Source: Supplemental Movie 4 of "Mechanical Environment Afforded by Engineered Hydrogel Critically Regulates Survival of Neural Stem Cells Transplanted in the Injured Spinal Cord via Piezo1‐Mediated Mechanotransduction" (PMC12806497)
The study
The authors transplant rat neural stem cells (NSCs) with an engineered hydrogel into the contused rat spinal cord. In culture, they grow NSCs on gels of defined stiffness and examine adhesion, shape, viability, actin, cell elasticity and calcium.

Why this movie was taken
It is the drug-treated condition in a test of whether the actin cytoskeleton affects intracellular calcium in NSCs on a stiff substrate. Primary NSCs from embryonic day 14 rat spinal cord were plated for 24 h on a poly-D-lysine-coated 25 kPa polyacrylamide gel, treated with the actin-depolymerising drug cytochalasin D ("Cyto D"; 20 µM, 30 min), then loaded with the calcium dye Fluo-4 AM (green, brighter when calcium rises). The NSC cultures were made from GFP-expressing rats; whether GFP adds to the green here is not stated. No stimulus is described during filming. Single panel, laser scanning confocal; the methods give one image per second for 1 min, but no clock is visible in the frames supplied. A title card opens the file. Scale bar 20 µm.

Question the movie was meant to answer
How does intracellular calcium behave over time in NSCs on a 25 kPa gel after cytochalasin D treatment?

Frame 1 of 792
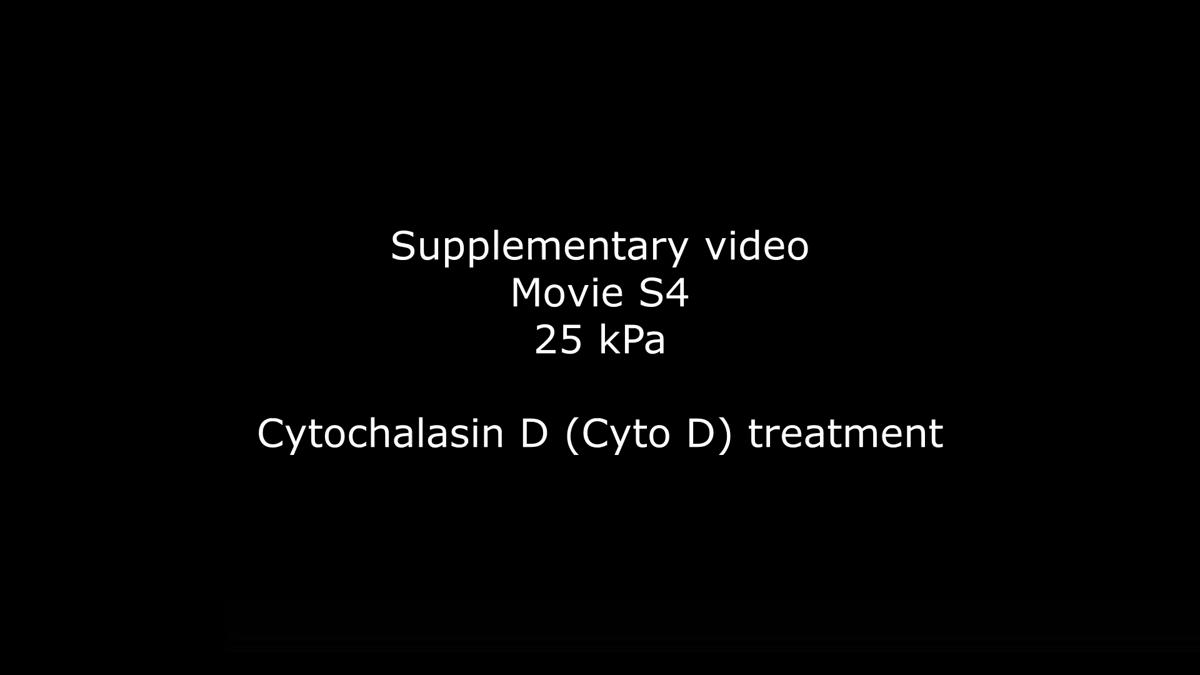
The cells under study are neural stem cells from embryonic day 14 rat spinal cord, the progenitors that build the cord's neurons and glia. After a day on a stiff 25 kPa gel, they hold on through poly-D-lysine, whose positive charge binds the cell surface, probably supplemented by matrix the cells deposit themselves. In adherent cells generally, cortical actin and myosin pull on such contacts, and a stiff substrate resists, so tension builds. That tension can open mechanosensitive channels such as Piezo1, known in neural stem cells from other work, and the calcium that enters can be amplified by release from the endoplasmic reticulum. Pumps then return cytosolic calcium to its low resting level.

Cytochalasin D caps the growing ends of actin filaments, so the network falls apart and tension should drop. If actin sustains calcium activity, Fluo-4 should stay steady or flicker little; persistent transients would point to sources that do not need intact actin. Actin loss could also disturb store–membrane contacts, so quiet cells alone would not prove a tension mechanism. Any GFP would add a constant background, making changes over time more informative than absolute brightness.

This frame is only the title card naming the gel and drug, so the cells' state cannot yet be judged.

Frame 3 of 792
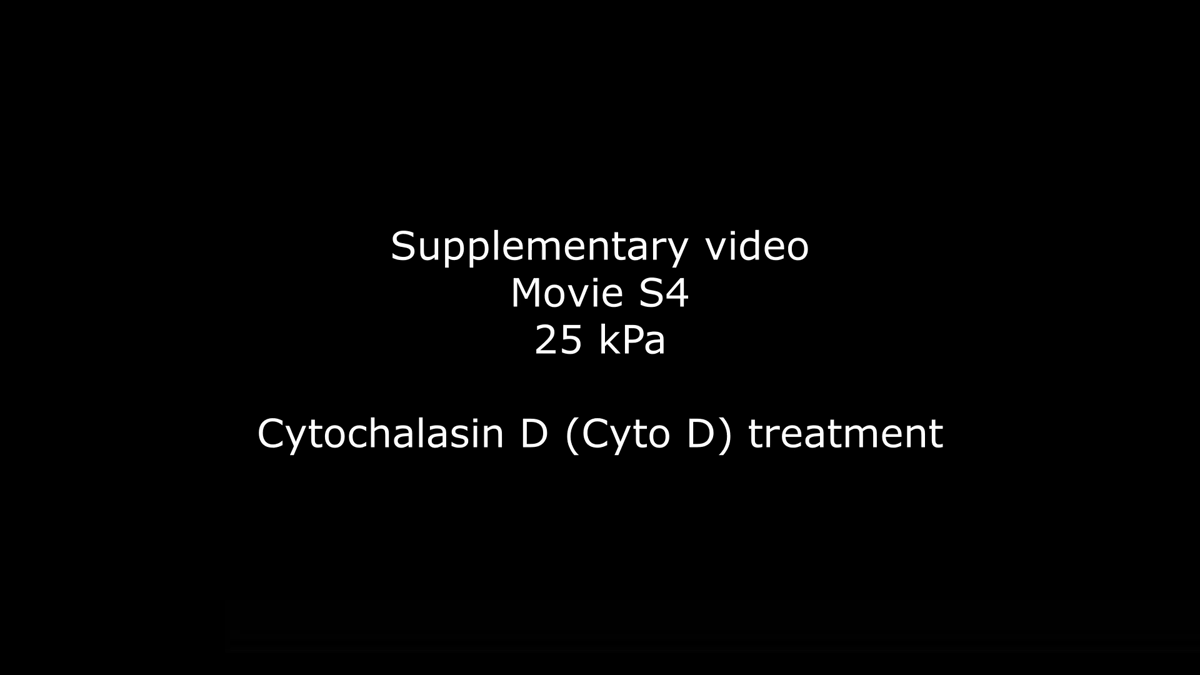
The neural stem cells are still out of view: the title card has not changed, so this interval says nothing yet about their calcium, their shape or how well they hold on to the gel.

When the cells appear, their outline will be the first clue to whether the drug has worked. In other adherent cells, half an hour in micromolar cytochalasin D collapses the cortex into scattered actin clumps, and thin protrusions retract or are left as branched remnants supported by microtubules. Rounded or arborised cells would therefore fit lost actin tension, although stem cells only a day after plating may be fairly round anyway. Because the drug went on before the dye and before filming, the movie can show only the state the cells have settled into, not the moment their actin gave way. Any effect on calcium has to be judged against untreated cells on the same gel.

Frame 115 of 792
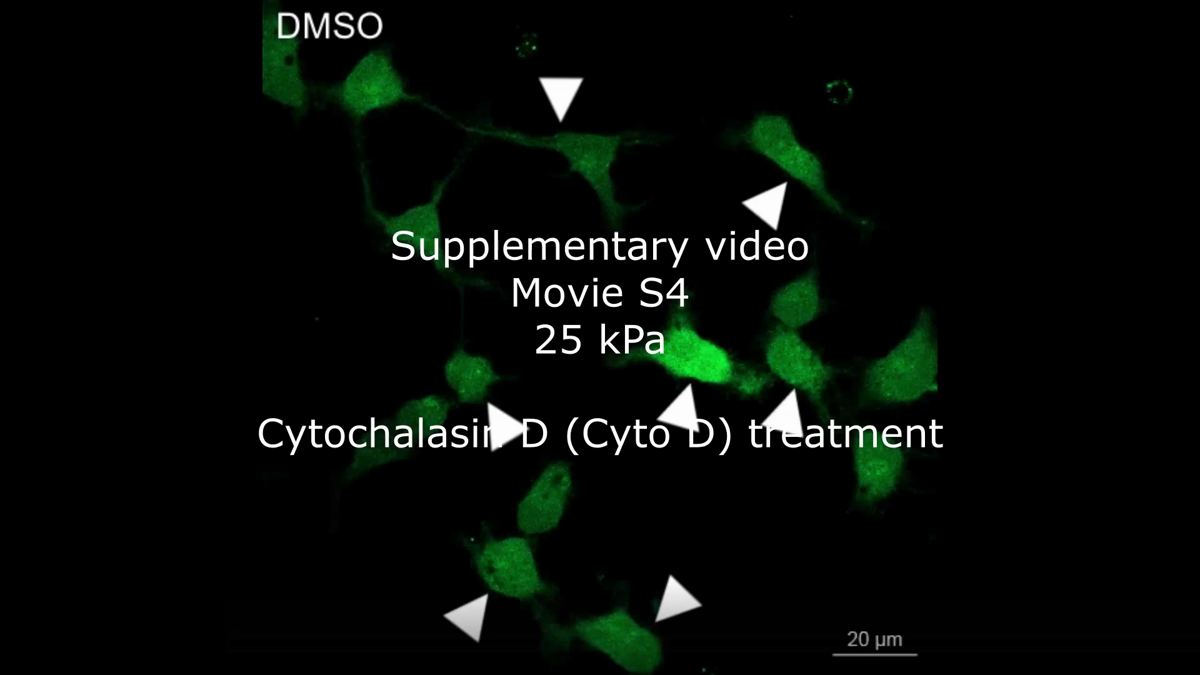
The neural stem cells come into view attached and still extended. Several somata, roughly 10–15 µm across, send thin processes tens of micrometres long to neighbours, while others are rounder and lie in pairs or short chains. However, the panel is labelled DMSO, normally the vehicle control, under a title naming cytochalasin D. This could be a labelling slip or a control clip, so my earlier assumption that these cells had lost their actin is now provisional. Shape does not settle it: long processes suit intact actin, but microtubules can hold them up after the drug.

Fluo-4 fills the cell bodies fairly evenly, and one arrowed cell is far brighter than its neighbours. It may be caught at high calcium, or simply hold more dye or GFP. If it dims over the coming seconds, that would favour a transient; a steady glow would point to loading, GFP or sustained high calcium. The other arrowed cells sit at modest levels, so activity cannot yet be judged.

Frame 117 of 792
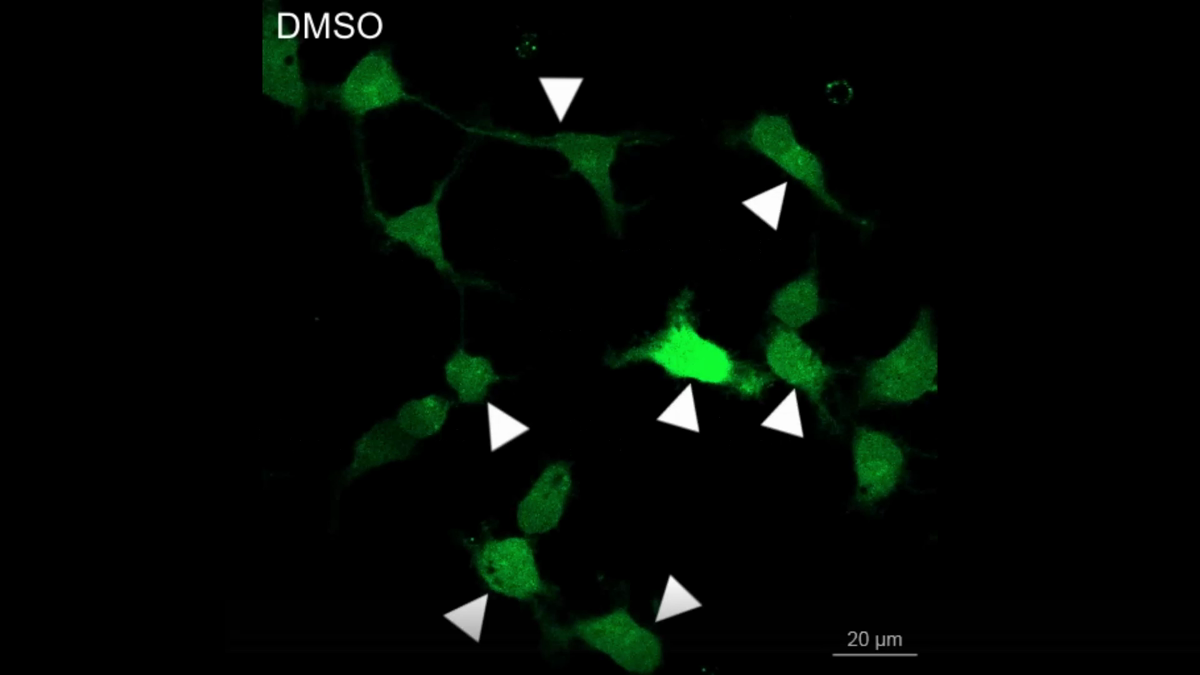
One stem cell raises its cytosolic calcium sharply while most of its neighbours stay near their resting level. Its Fluo-4 signal jumps by at least a quarter from one image to the next, filling the soma and lighting its short processes. Dye loading or GFP cannot change that fast, so they no longer explain this cell's brightness alone. A fading title card would have altered all cells together, and most barely change.

The exception is the lower-left arrowed cell, which brightens by about a fifth in the same step and may be starting a rise of its own. It lies far from the first cell, with quiet cells between, so a shared signal is not needed to explain both.

The first cell was already brighter than the rest, so we probably caught it mid-rise. Entry through plasma-membrane channels, amplified by store release, could flood the whole cell this way, but the frames cannot separate these sources. About half the soma now saturates the display, hiding the true peak. The arrowed neighbour beside it does not follow, so there is no sign yet of spread between cells.

With the title gone, the DMSO label remains, making a vehicle-control clip the likelier reading: this rise probably shows activity with actin intact.

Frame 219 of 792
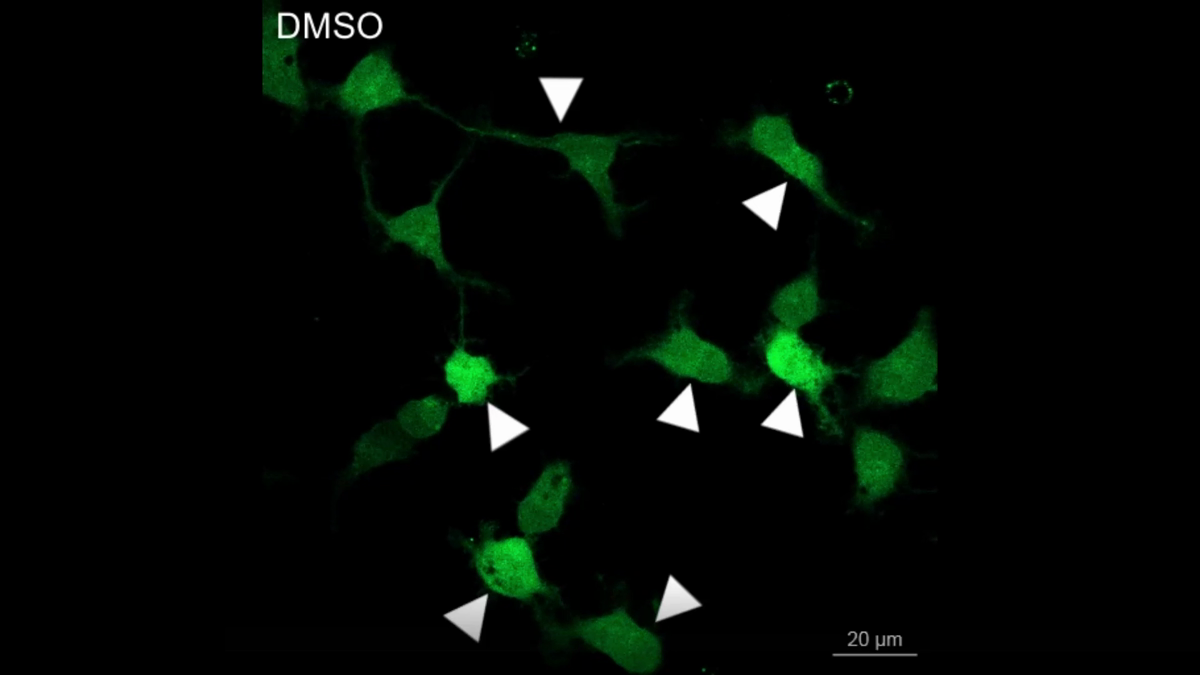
The stem cells fire separate calcium transients, most rising faster than they decay, as expected when channels open quickly and pumps clear calcium more slowly. The first cell's Fluo-4 signal falls back near its neighbours' level, so its brightness was a transient rather than heavy loading or GFP. The lower-left arrowed cell nearly doubles its signal, then the first cell's right-hand neighbour flares as the first declines. The arrowed cell at the bottom, next to the lower-left one, rises by more than half over the same images and returns to rest. The elongated upper-right cell flares next, down to its process tip, and has mostly recovered when the small round cell on the left, after a slow ramp, jumps to a high level. That makes six responding somata. The thin process of the upper arrowed cell also brightens near a branch point for two or three images while its soma stays level, so calcium can rise locally too.

Two pairs of neighbours fired in succession, so a short-range relay is possible, although cells touching one member of each pair stay quiet and the later responders are distant. Independent firing remains likelier than a travelling wave, though a diffusible signal such as ATP is possible. The first cell's neighbour settles at a raised level instead of recovering fully, perhaps through continued entry or store release. Under the DMSO label, this is probably spontaneous control activity; its dependence on actin is still untested here.

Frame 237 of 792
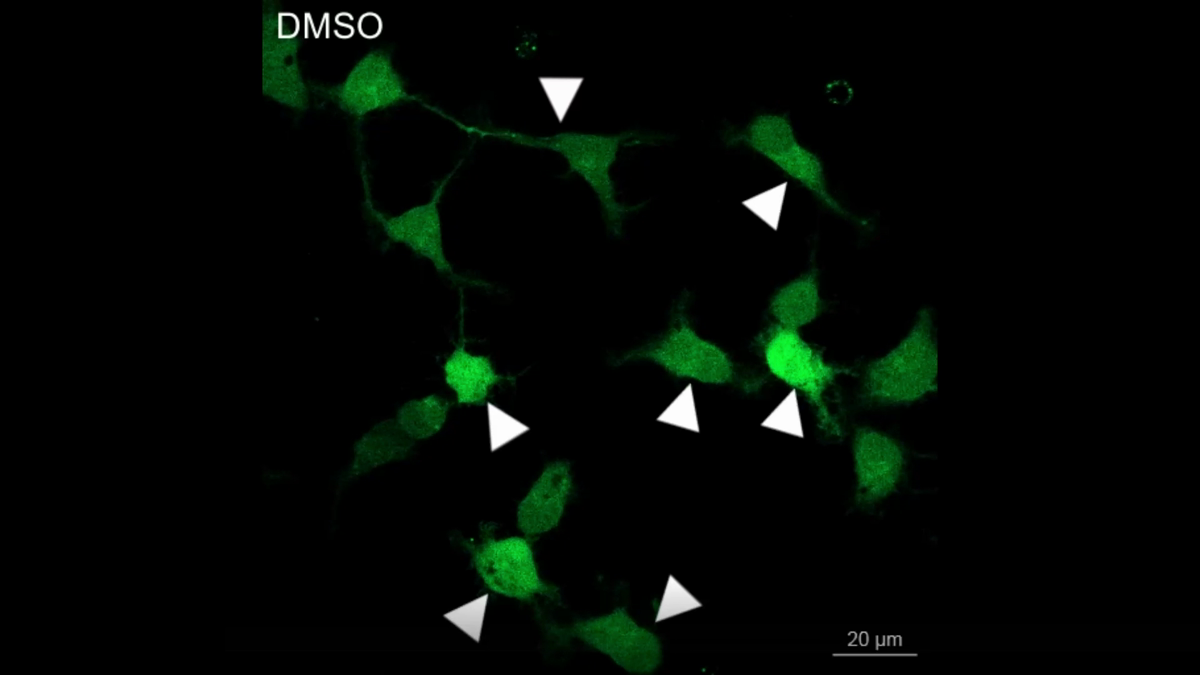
The stem cells are between large transients, with those that have fired slowly clearing calcium. The elongated upper-right cell dims a little further, and the small round cell on the left eases only slightly from its raised level. Such gradual decline fits pumps in the plasma membrane and endoplasmic reticulum working against a waning calcium entry or store release.

The first cell's right-hand neighbour does not follow that course: its soma stays high and brightens slightly, while the cell touching it and the first cell remain low. Its plateau therefore probably reflects continuing entry or release, though impaired clearance or damage is possible. The contrast again argues against calcium passing freely between touching cells.

In the last frame, the thin process of the upper arrowed cell brightens again near its branch point while its soma stays level. Because the same spot has already brightened and recovered in this clip, a recurring local calcium rise is likelier than flicker. In human neural stem cells, myosin-driven traction evokes local Piezo1 calcium flickers in this way (PMC6685976), but the dye alone cannot name the channel here.

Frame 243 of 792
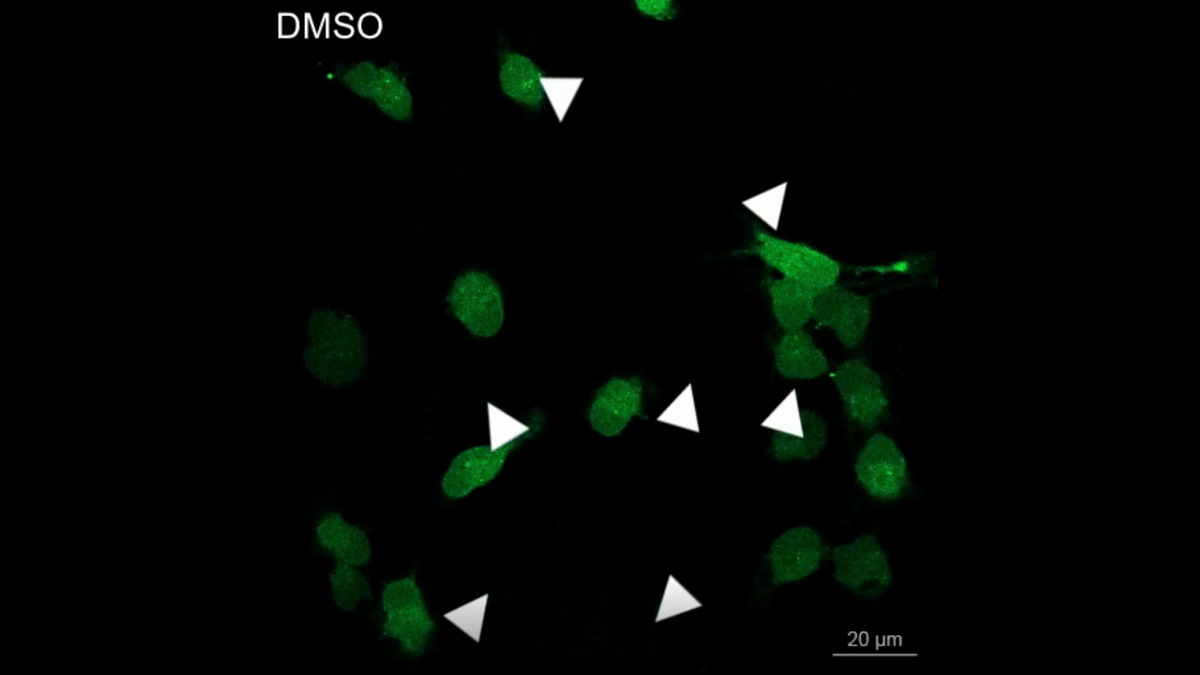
These are different stem cells: the movie cuts to a new field, so no cell changed shape or calcium level between the two frames. Most of these cells are compact and oval, with smooth outlines and few visible processes, where the previous group was spread and branched. That is what lost actin tension would look like: the cortex no longer supports spreading, and thin extensions retract. One cell above a tight cluster still has processes, one of them beaded with a bright swelling, perhaps a remnant held up by microtubules.

The arrowheads are unchanged and several now point at empty gel, so the DMSO label was probably carried over too, and this may be the cytochalasin D clip. Local differences in density or adhesion could also produce rounder cells.

Fluo-4 is modest in most somata and higher in the process-bearing cell, but one view cannot separate calcium from loading or GFP. The recurring branch-point rise in the previous field can no longer be followed.

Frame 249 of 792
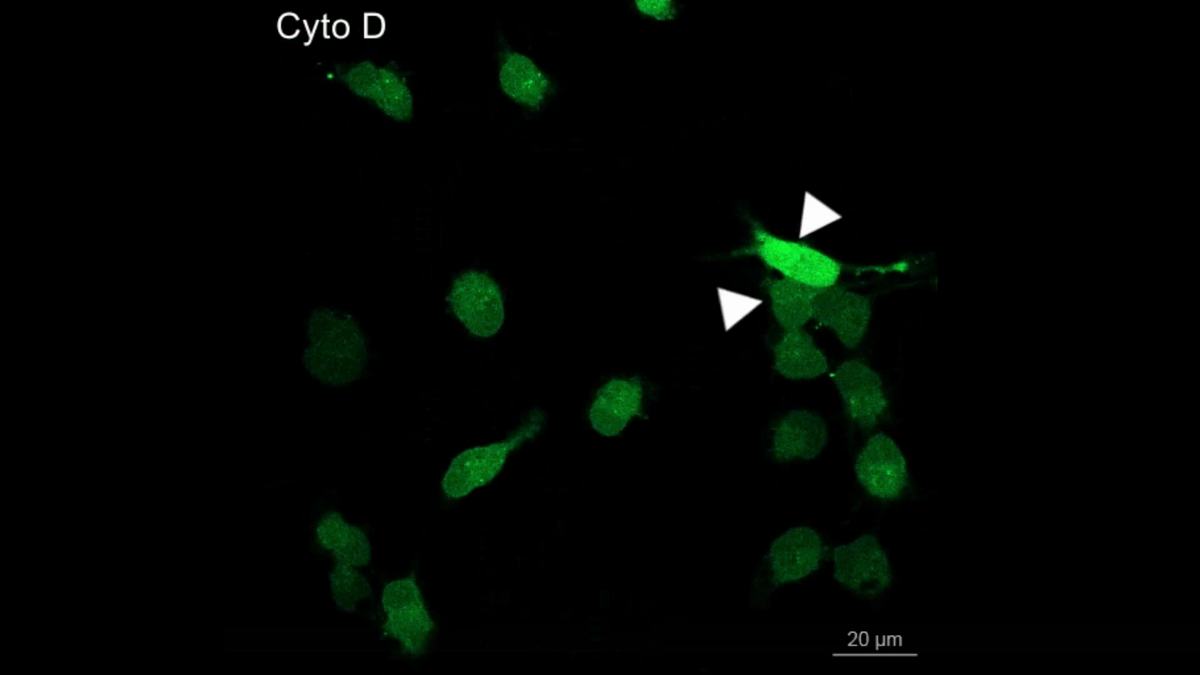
A stem cell in the drug-treated field raises its cytosolic calcium: the process-bearing cell above the cluster brightens sharply throughout its soma and more faintly in its nearby processes. The label now reads Cyto D, confirming that the DMSO label was carried over and that the earlier transients came from vehicle controls.

At least this cell can therefore still mobilise calcium after cytochalasin D, perhaps through store release or channels that do not need an intact actin cortex. However, it is also the least rounded cell here, so it may have kept some actin or tension, and drug stress is another possible trigger.

The touching cells below do not follow, including the second arrowed one, and the scattered cells stay steady, so calcium is not visibly spreading. The beaded swelling dims slightly while the soma climbs, so its brightness does not simply follow this rise: it may be an earlier local calcium rise already fading, or trapped dye going out of focus.

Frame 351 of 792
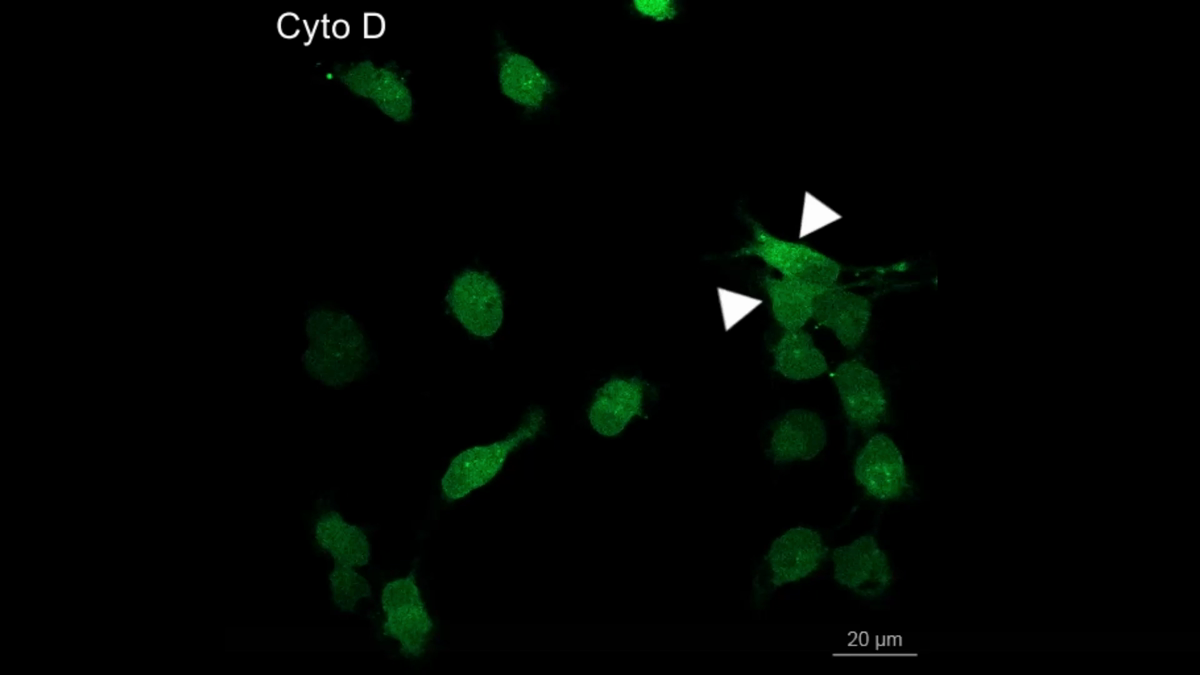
The process-bearing cell completes a full calcium transient after cytochalasin D. Its Fluo-4 signal climbs until the soma saturates the display, drops quickly, then eases toward its starting level. The recovery argues against lasting membrane damage, and suggests that calcium pumps still work once entry or store release wanes. At the peak the signal fills the whole soma, but as calcium falls one end becomes clearly dimmer. That end is probably the nucleus, with dye in organelles or calcium around stores keeping the other end brighter. The process and its beaded swelling dim along with the soma, the swelling to about half, so much of its earlier brightness was probably calcium too.

This cell is not alone. A compact cell cut off at the top edge of the field doubles its signal just after the first one peaks, until about half of what is visible saturates, and it recovers far more slowly. A round cell to its left rises by about a quarter and recovers. The cytochalasin D field therefore contains two strong responders and a weak one, and the last two are compact, so large rises do not need a branched shape.

The second arrowed cell, touching the first, creeps up by about a tenth as the first recovers. A weak relayed signal or a small rise of its own could explain this. The other cells stay steady and keep their shapes: the drug has not abolished large transients, but fewer of them would still fit a role for actin.

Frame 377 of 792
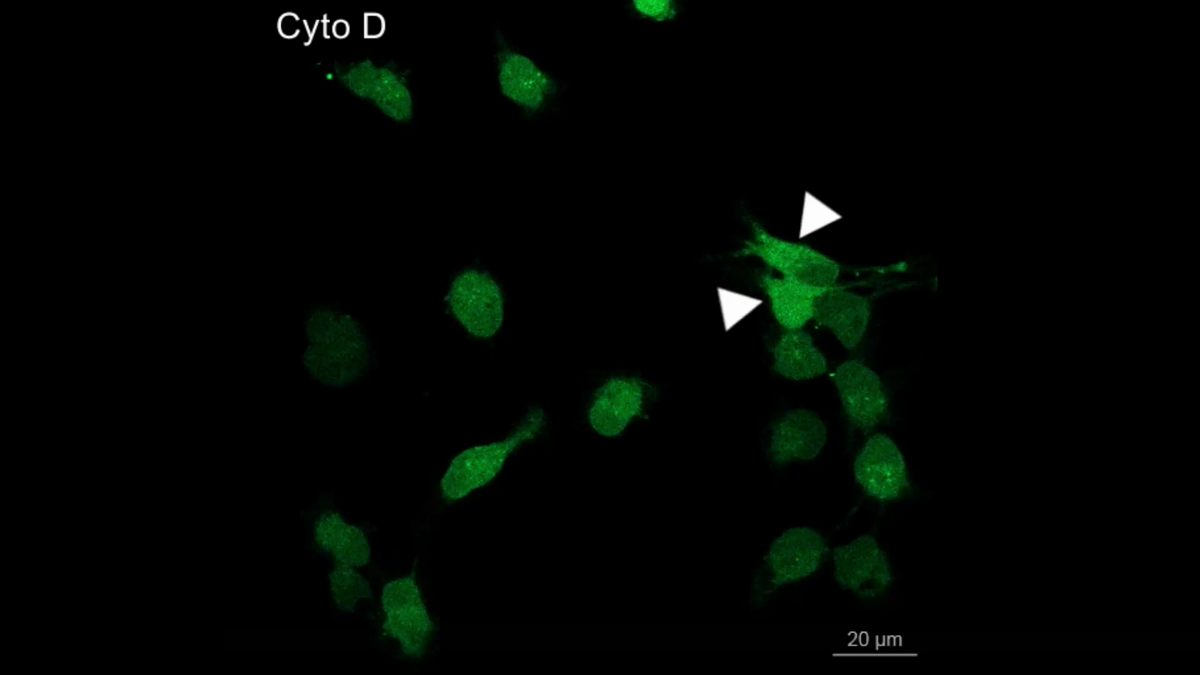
The second arrowed stem cell now mounts a calcium rise of its own under cytochalasin D, and the rise starts in a process. A thin process running beside the cluster brightens about fourfold, first some 15–20 µm out from this cell and then along the stretch leading to it. One or two images later, as the process dims, the soma climbs until it and its extension toward the right-hand neighbour are clearly brighter. The order suggests that calcium, IP3 or a depolarisation travelled inward from a local trigger, perhaps channel opening in the process. The process crosses close to other cells, so its ownership is likely rather than certain.

The first cell stays near its recovered level while its neighbour climbs, so calcium is unlikely to be flowing directly between their somata. A slower relay through ATP or IP3 remains possible, but the two other cells touching the responder stay low, so independent firing fits as well. The soma is compact, yet the cell still has a thin process able to raise calcium, so rounding under the drug does not mean that every protrusion has gone. The cell at the top edge continues its slow recovery, and no new cell joins.

